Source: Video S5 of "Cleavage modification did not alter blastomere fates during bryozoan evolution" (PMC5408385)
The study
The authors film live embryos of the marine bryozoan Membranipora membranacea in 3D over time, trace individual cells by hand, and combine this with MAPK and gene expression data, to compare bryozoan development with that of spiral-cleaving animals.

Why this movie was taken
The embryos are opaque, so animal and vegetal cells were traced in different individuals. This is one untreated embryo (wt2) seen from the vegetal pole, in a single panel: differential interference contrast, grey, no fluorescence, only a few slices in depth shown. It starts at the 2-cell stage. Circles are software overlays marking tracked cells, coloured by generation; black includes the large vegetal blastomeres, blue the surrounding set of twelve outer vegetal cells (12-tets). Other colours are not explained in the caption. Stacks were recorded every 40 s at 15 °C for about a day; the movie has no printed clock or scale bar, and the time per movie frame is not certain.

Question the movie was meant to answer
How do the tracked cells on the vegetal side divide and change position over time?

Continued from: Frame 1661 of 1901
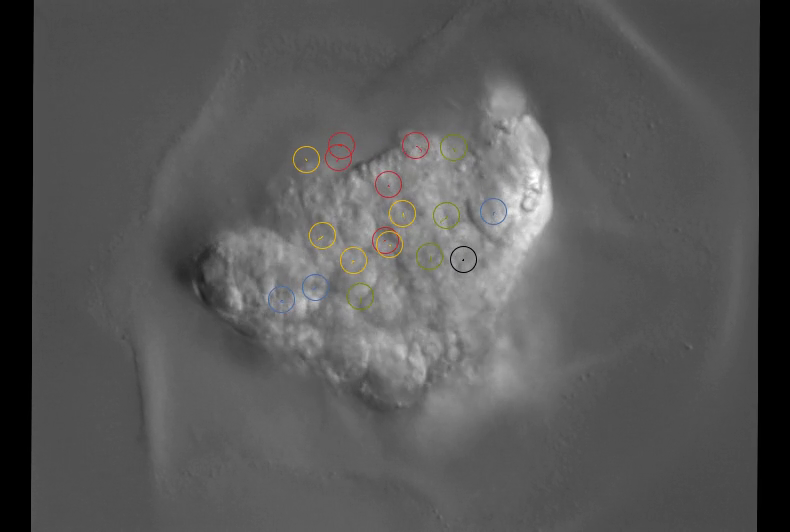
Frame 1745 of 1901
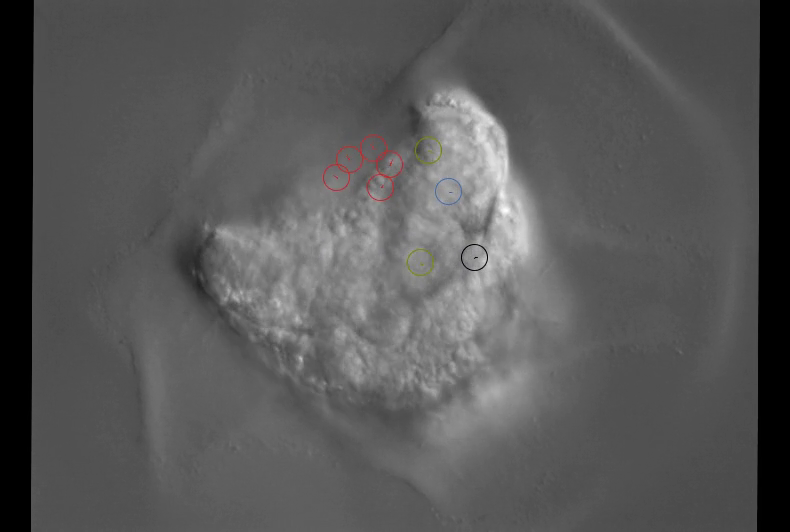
The embryo keeps folding, and its upper-right region is becoming a distinct, rounded lobe. A fine line inside the right margin lengthens, then late in the interval opens into a wedge-shaped cleft. A shaded groove runs from near it toward the lower side. Two tissue masses are probably bending against each other, so the rim I read as a possible outer epithelium may be partly this fold's edge.

The notch around the left lobe fills early and the lower lobe flattens into a continuous granular flank, which weakens my reading of those lobes as stable larval shaping. Tilting or reversible contraction could explain it.

Five tracked innermost cells gather near the upper margin, over partly blurred tissue. One of the five is new: early in the interval a left-hand cell of this group is marked as dividing, so surface division has not stopped. The others may be converging or foreshortened by tilt. The tracked large blastomere stays nearly still beside the cleft, again fitting a deeper position. The small upper bulge disappears, leaving extrusion unproven, and further tracks are lost.

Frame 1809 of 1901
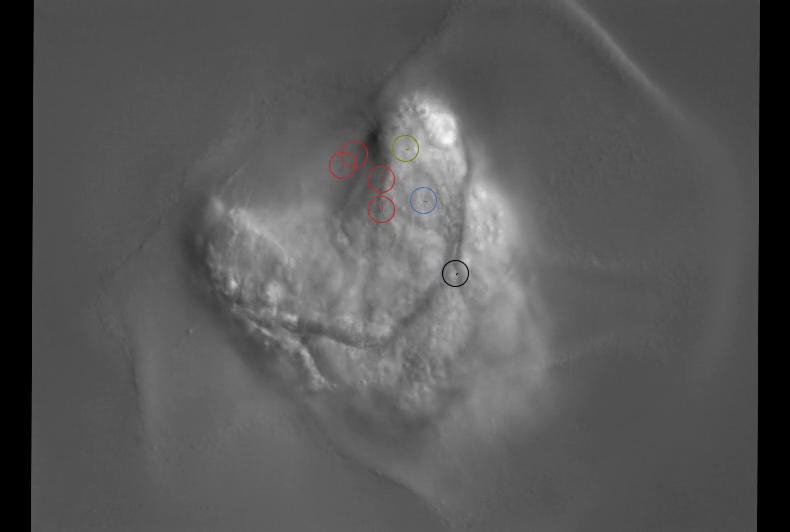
The embryo's vegetal side is crossed by one long boundary between an inner field and an outer region. The wedge-shaped cleft on the right extends toward the vegetal centre, and a groove appears along the lower side. Midway, the two quickly join into a continuous curve from the upper lobe to the left lobe, which then sharpens slowly. The curve may mark a boundary between vegetal ectoderm and future larval rim tissue, perhaps an early step in forming the vestibule, but no tissue marker tests this. The all-focus version of this recording (Video S1) already shows the boundary as continuous before this point, so the sudden joining mostly reflects the groove coming into the slices shown here as the body shifts.

The upper lobe narrows and the gap beside the left lobe deepens. A smooth, bright body emerges at its tip, possibly a cell or refractile inclusion.

The tracked large blastomere now lies along the groove, but its depth remains unclear. Two other tracks are lost, and no division is evident.

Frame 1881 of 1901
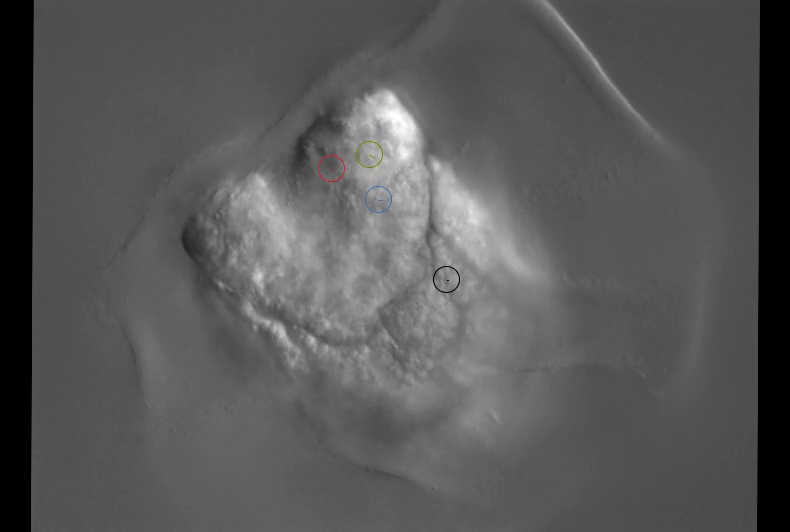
The embryo's outer region resolves into distinct tissue masses, so my earlier picture of one long fold around a uniform rim was too simple. On the lower right, a rounded, finely granular mass gradually gains a sharp contour against the inner field, and the curve now reads as an upper groove and a lower one. The all-focus version of this recording (Video S1) shows several rounded masses lying there already, so focus is probably revealing this one rather than it forming now. It could be a tissue fold or a larval rudiment; nothing here identifies which.

The inner field becomes heart-shaped as its left and upper lobes round out on either side of the gap. Three tracked cells remain on the upper lobe, and the two nearer the upper groove shift left with it, while the tracked large blastomere barely moves and ends just outside the groove. This fits surface tissue moving independently of it, though its depth is still uncertain. The egg envelope sharpens too, so focus or tilt contributes.

The bright body at the upper lobe's tip merges into a broad highlight, which weakens my reading of a separate cell. Further tracks are lost, and no division is clear.

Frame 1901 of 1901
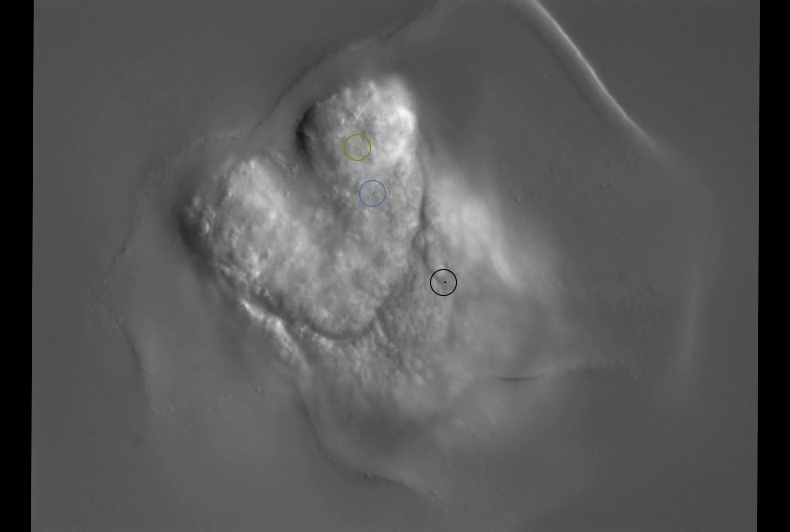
The embryo's two vegetal-side lobes stand further apart, turning the inner field into a deep V joined at its base. The gap between them gradually deepens and gains a sharper edge, while the upper lobe extends slightly and rounds. No furrow or new pair of markers appears. The all-focus version of this recording (Video S1) shows the two lobes as corners of one continuous granular surface on a lengthening body, with only a shallow dip between them. The V is therefore largely the part of that surface lying within the slices shown here, and tissue bending or tilt explains it better than separation.

The lower-right mass loses its crisp contour early and merges into the surrounding granular tissue. This is probably a focal change, because rounded masses persist there in the all-focus version. The upper and lower grooves persist too, making the boundary of the inner field the steadiest feature. The highlight at the upper lobe's tip resolves into granular texture, giving no support for a separate cell.

One upper-lobe track ends. The two left, including one with the 12-tet marker, move slightly with that lobe, while the tracked large blastomere stays nearly still beside the groove. Its depth and the final closure remain unresolved.

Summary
The embryo builds its vegetal side through repeated divisions followed by compaction, probably as cortical tension falls and adhesion spreads. Frame timing is uncertain; at one frame per 40 s stack, the movie would span about 21 h.

Two blastomeres became four by frame 61. Third cleavage, marked in all four cells between frames 157 and 165, produced eight cells, probably in animal and vegetal tiers; an equatorial third division is described for this species (PMC5104510). By frame 369, the vegetal quartet had formed a two-by-four array. Fifth cleavage, between frames 437 and 509, left four large blastomeres ringed by twelve outer cells. By frame 989, radial divisions had turned this ring into two tiers of twelve. Three large blastomeres divided between about frames 733 and 765, the lower-right one only near 1121.

From about frame 989 to 1469, innermost cells drew toward a groove while large-blastomere tracks shifted or ended, which probably reflects internalisation. Thereafter the embryo folded and lengthened while scattered surface cells still divided (about frames 1485–1685). Tilt and shallow focus exaggerate the lobes: the all-focus version of the recording (Video S1) shows continuous tissue between them. Smooth nuclear discs between early divisions support alternating interphase and mitosis.

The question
The movie answers this partly: divisions clearly, later positions less so. Frames 273–369 show four vegetal cells splitting into inner and outer daughters across the first cleavage plane. Frames 437–509 show each of the eight dividing at right angles to that, giving four large blastomeres and twelve outer cells in a nearly mirror-symmetric array. Frames 749–989 show the twelve dividing radially, and by 1229 a further radial round adds eleven innermost cells and nine between the two original tiers.

Frames 1229–1469 show the innermost cells converging across the midline. Large blastomeres probably go beneath them, but shallow depth, tilt and lost tracks leave their internalisation and final closure unproven.

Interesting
1. Inner cells divide before outer cells at fifth cleavage (frames 437–509). Inherited cytoplasm or early fate may set cycle length. I am confident of the order, not the cause. Nuclear and cell-cycle reporters, with isolated inner and outer cells, would test it.

2. One large blastomere, the lower-right, divides some 360–390 frames after the other three, about 4 h at one frame per stack. This breaks the symmetry of the vegetal quartet and could mark quadrant identity; Video S3 of the study reports a D-quadrant animal cell dividing 2 h late in other embryos. I am fairly confident of the delay, which rests on the tracking rather than a visible furrow, and the quadrant is not identified here. Nuclear imaging in several embryos, matched to MAPK staining and followed by MAPK inhibition, would test whether the signal sets the delay.

3. The four-cell centre is offset at frames 89–157, nearly straight by 237, and offset again in the same direction as fourth cleavage begins (about 253–281). Rounding and packing could reveal it each time, or it could reflect a lasting chirality. Embryos of this species do show chirality by fate: in 9 of 11, the right four-cell blastomere was sister to the posterior one (PMC5104510). I am fairly sure of the offset in this plane and unsure of its meaning. Scoring its handedness in 3D against that fate handedness, and lowering contractility, would separate the two.

